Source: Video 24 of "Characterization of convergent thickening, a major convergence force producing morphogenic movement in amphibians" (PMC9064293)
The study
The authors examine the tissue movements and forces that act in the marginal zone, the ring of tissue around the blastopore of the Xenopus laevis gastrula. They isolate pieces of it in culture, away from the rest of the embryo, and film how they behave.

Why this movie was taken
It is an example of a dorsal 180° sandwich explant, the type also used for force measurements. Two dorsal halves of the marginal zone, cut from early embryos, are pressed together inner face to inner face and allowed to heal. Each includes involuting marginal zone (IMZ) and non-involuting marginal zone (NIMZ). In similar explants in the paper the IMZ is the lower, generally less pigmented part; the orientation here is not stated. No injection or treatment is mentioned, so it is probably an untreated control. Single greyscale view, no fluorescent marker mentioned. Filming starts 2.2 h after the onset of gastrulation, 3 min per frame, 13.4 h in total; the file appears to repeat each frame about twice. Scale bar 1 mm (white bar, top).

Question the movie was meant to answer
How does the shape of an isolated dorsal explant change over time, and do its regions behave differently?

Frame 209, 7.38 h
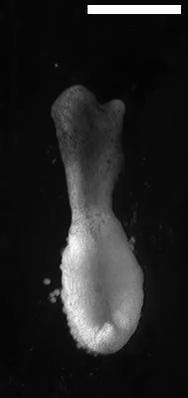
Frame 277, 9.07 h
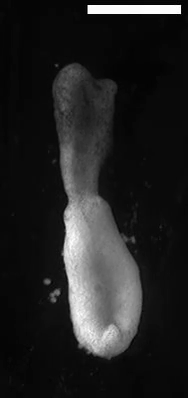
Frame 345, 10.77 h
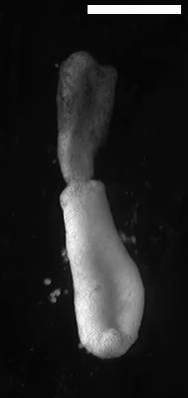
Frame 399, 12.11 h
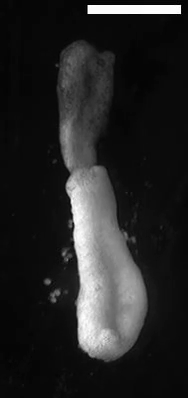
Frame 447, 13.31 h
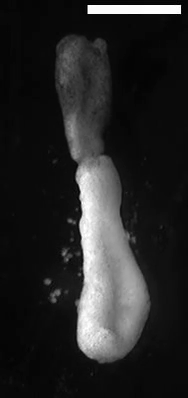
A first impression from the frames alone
IMZ builds an overhanging collar that advances over the NIMZ shaft. Seen: a smooth taper at about 8 h becomes a shoulder by about 9 h and a squared, overhanging collar by 10.8 h, while the neck tightens from about 0.33 to 0.26 mm. From 10.8 to 13.3 h the collar outruns the adjoining neck by up to 0.05 mm per interval, yet the rest of the pigmented half keeps nearly its own length. Known: in exogastrulae, mesendoderm and ectoderm are joined by a constricted stalk, and a similar collar forms in giant explants of this study. Inference: tissue is overlapped or tucked in at the border. The IMZ, unable to involute, may be sleeving over the NIMZ, driven by circumferential tension at the limit of involution or by differences in adhesion.

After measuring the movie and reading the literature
A pinched collar between two frog gastrula tissues
In one frog gastrula explant the border between future mesoderm and future ectoderm pinches into a step with a squared lip, and at both sides, but not in the middle, some 25-90 micrometres of neighbouring ectoderm are lost from view in about 2.5 hours; whether it is covered, folded in, thickened or merely hidden by the view was not testable.

First, the limit: the tests that would decide this finding are sections or two-colour labels through the collar, and a single surface view cannot replace them. The mechanism is untested, and loss of tissue at the rim was measured in one explant, at two of three positions.

When two dorsal marginal zones are sandwiched together, the pale involuting half and the pigmented non-involuting half both narrow and lengthen. The first reader saw their border change late from a taper to a squared collar and proposed that the involuting tissue sleeves over its neighbour.

The shape change is real: a shoulder by 9 h and a square, two-lobed rim by 10-12 h. The neck narrows by about a quarter, from 0.42 to 0.32 mm, at every threshold tried. It then widens again, and the shoulder-to-neck ratio falls from 1.35 to 1.17 by 13.3 h, which does not look like a steadily advancing sleeve.

The advance is only partly confirmed. In flow tracks the shaft keeps its length except next to the neck, where 194 um becomes 120 um between 10.8 and 13.3 h. A patch tracker finds 24-49 um lost on the left and 43-87 um on the right, resembling a simulated occlusion. Against this, the middle column shows no loss, though its rim trace is faulty, and after 14.6 h the segment next to the neck measures 172-194 um again, perhaps because the neck is then mis-located.

A step or crease appears in four of five other movies opened, a clear lip in two, including a ventralized giant; the only other dorsal explant of this type shows no clear overhang by 9 h. In the ventral explant pigment spreads onto the involuting face instead.

A two-sided furrow between tissues that cohere poorly, with slight infolding or overlap, fits best (0.5). Hiding by tilt (0.2), active sleeving (0.15) and thickening in depth (0.13) remain. Speckles on the collar seem to draw towards the cleft by eye, but flow tracks agree only after 13 h. In naked dorsal explants engulfment starts and then reverses at stage 10.5.

The source paper already describes the constricted border and a thick collar there; related work reports rounding of older explants and high tension at ectoderm-mesoderm contacts. What is left as new is a late time course and a modest, unexplained loss of visible tissue at the sides of one explant.

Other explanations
1) IMZ actively sleeves over the NIMZ (first reader), about 0.15. For: loss confined to the rim at the sides with an occlusion-like profile; naked ventral IMZ engulfs NIMZ. Against: no loss in the mid column; collar prominence falls after about 10 h; naked DORSAL explants reverse engulfment at stage 10.5; the paper suggests the epithelium restrains it; the segment reads long again after 14.6 h.

2) Projection or tilt hides the neck, about 0.2. For: single view, right side of shaft blurs, explant bends after 14 h, apparent return of length late. Against: the step is in silhouette on both sides and the loss is at both sides. Not testable here.

3) NIMZ shortens and thickens near the rim after extension, about 0.13. For: tip-to-neck length falls 1398 to 1258 um (8.6-13.3 h) and the neck re-widens. Against: the farther shaft keeps its length and the near segment does not widen in plane. Thickening in depth was not measurable.

4) File artefact, below 0.02: no jumps in the window, narrowing at all three thresholds.

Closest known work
Nearest: PMC9064293 (source; opened, passages and seven figures). Same: constricted border, thick IMZ collar, engulfment of NIMZ by IMZ in naked explants. Differs: mostly earlier stages; no measurement of visible shaft at the rim; dorsal engulfment reverses. Left as new: only the late (9-13 h) time course in one epithelium-covered dorsal explant and the local loss at its two sides.

PMC5896886 (opened, passages): later D180/V180 mesoderm 'rounded up to some extent', near-circular section. No lip or overlap in the passages read.

PMC5537356 (opened, passages): high heterotypic tension keeps Xenopus ectoderm and mesoderm apart; different assay.

PMC3046958, PMC4172438: search abstracts only, not opened. Exogastrula stalk: no open paper found, so it stays a lead.

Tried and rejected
Splices: jumps lie outside the window. Threshold effect on narrowing: holds at three thresholds. Kymograph rim alignment: jumps on the left near 10.3 h and mid near 12.7 h. Speckle contrast by row: too noisy. Reader's absolute widths: not reproduced. In-plane widening as the reason for shortening: not supported for the near segment; depth untested. Convergent extension as a requirement for a lip: spoken against by one ventralized giant, by eye. Not run because the call limit was reached: corrected mid-column rim, shaft tracking in Videos 2, 3 and 7, remaining figures.

